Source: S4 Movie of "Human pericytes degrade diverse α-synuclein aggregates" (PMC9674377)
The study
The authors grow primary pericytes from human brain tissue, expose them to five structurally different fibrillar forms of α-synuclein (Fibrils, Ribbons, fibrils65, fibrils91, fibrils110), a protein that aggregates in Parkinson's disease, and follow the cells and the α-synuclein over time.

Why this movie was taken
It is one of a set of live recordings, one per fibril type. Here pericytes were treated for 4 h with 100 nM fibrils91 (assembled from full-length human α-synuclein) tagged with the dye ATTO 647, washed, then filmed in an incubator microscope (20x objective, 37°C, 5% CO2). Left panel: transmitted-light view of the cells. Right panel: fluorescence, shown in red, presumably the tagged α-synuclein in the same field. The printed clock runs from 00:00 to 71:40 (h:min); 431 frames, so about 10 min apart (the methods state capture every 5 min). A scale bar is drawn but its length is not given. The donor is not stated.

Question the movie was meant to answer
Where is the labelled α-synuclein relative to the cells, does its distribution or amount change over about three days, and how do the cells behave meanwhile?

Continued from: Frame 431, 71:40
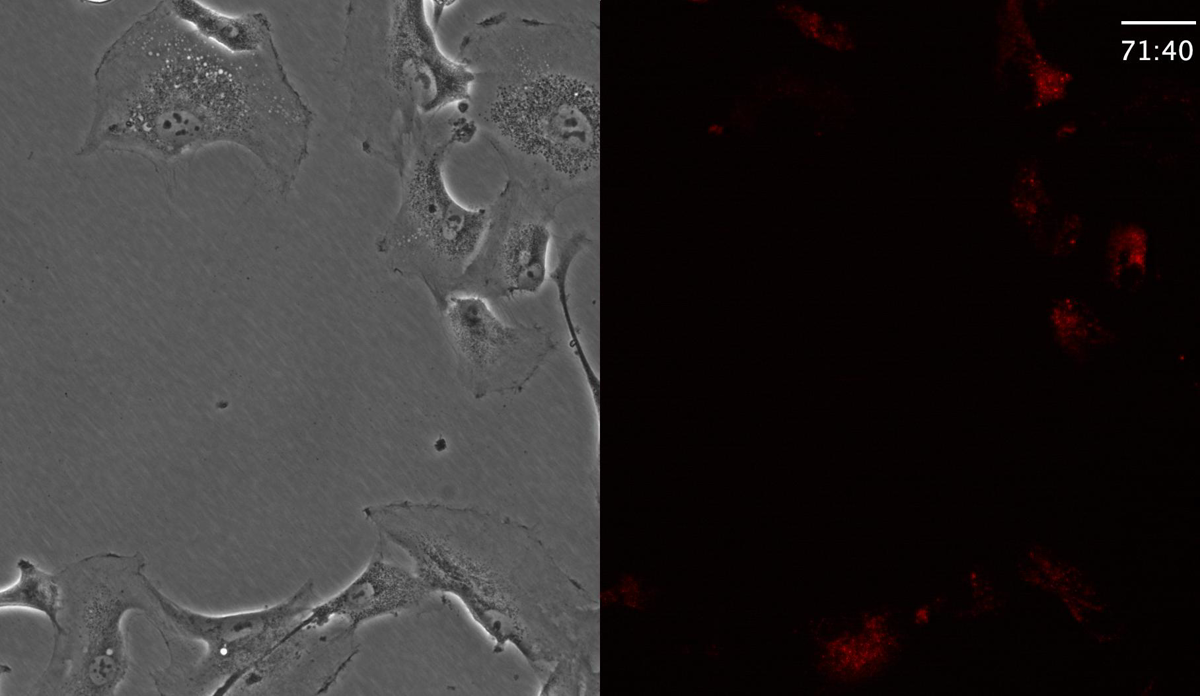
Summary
Brain pericytes are motile scavengers. Here, after a 4 h load and a wash, they keep ATTO 647-fibrils91 as intracellular-looking puncta, probably in endolysosomes. At 00:00 nearly every cell carries fine puncta around its nucleus. One cell divides at 00:30–00:40 and splits its label about equally. By about 09:30 the puncta are coarser and the field's label has roughly doubled, as it does in a single tracked cell, so unquenching or late capture of fibrils adds to any packing.

The store then follows cell shape. It stretches during migration (12:30–18:00), closes into a ring as cells re-centre (21:20–25:40), condenses as they round (about 33:10) and scatters as they flatten (35:50, 52:30). Lamellae stay nearly unlabelled.

Pericytes repeatedly touch and pull apart without sharing their main loads, but single labelled clumps do change hands (49:00–50:20; 53:40–57:30). Rounding often reverses. One small, nearly unlabelled body blebs and collapses at 20:50–21:10 and is probably engulfed by a neighbour by 26:30; one blebby loaded cell leaves view at about 53:50. The fluorescence at 18:10 repeats the 10:30 image and is disregarded.

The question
Location is clear at cell scale: label is mainly cell-associated, punctate and perinuclear throughout, though inside versus surface is not resolved. Distribution changes, from scattered to clustered and then with cell shape. Pericytes stay motile, with contact, contraction and respreading.

Amount is partly resolved. Field-wide label falls to about a quarter of its peak by 71:40, but tracked cells lose far less: about 15% in the solitary cell (09:20–28:00), none clear in the vesicle-rich pair (21:20–37:00), little in the broad loaded cell (37:50–67:50) and about 30% in the small edge cell (39:50–67:50). Departure of bright cells probably explains much of the field's dimming. Cells share the same illumination, so the steady ones argue against heavy bleaching, unless unquenching offsets it. In other work pericytes did degrade α-synuclein fibrils over days through lysosomes, more slowly in post-mortem control and Parkinson's lines than in biopsy lines (PMC9569325); dye may outlast protein. One fibril type cannot show whether structure matters.

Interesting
1. The vesicle-rich pericytes are dim at 15:30 and still dim at 71:40, but the pair's summed label is steady from 21:20 to 37:00. A smaller starting load now fits better than faster breakdown. Confidence is moderate, since the cells are faint. Test: lipid and LysoTracker staining, per-cell uptake at the wash, and lysosome inhibition.

2. Rounded pericytes stay phase-bright for hours and then respread without dividing (33:10–37:30; 50:00–52:30), unlike the rapid division at 00:40 or the collapse at 20:50. Weak adhesion or stress is plausible, and fibrils need not be responsible. Confidence is high for reversibility, low for cause. Test: unloaded and monomer-treated controls, with a viability dye and a histone reporter.

3. Retracting processes mostly bring puncta home (10:30, 36:40–37:00), yet one passes a clump to a partner at 49:00–50:20 and another strands clumps that a sparse cell later collects (53:40–57:30). Pericytes in other cultures passed α-synuclein particles along bridges formed as cells moved apart (PMC5322400). Confidence is high that label changed cell, low for the route or whether it is intact fibril, membrane remnant or adherent debris. Test: membrane labelling, confocal sections, and co-culture with unloaded, differently labelled pericytes.

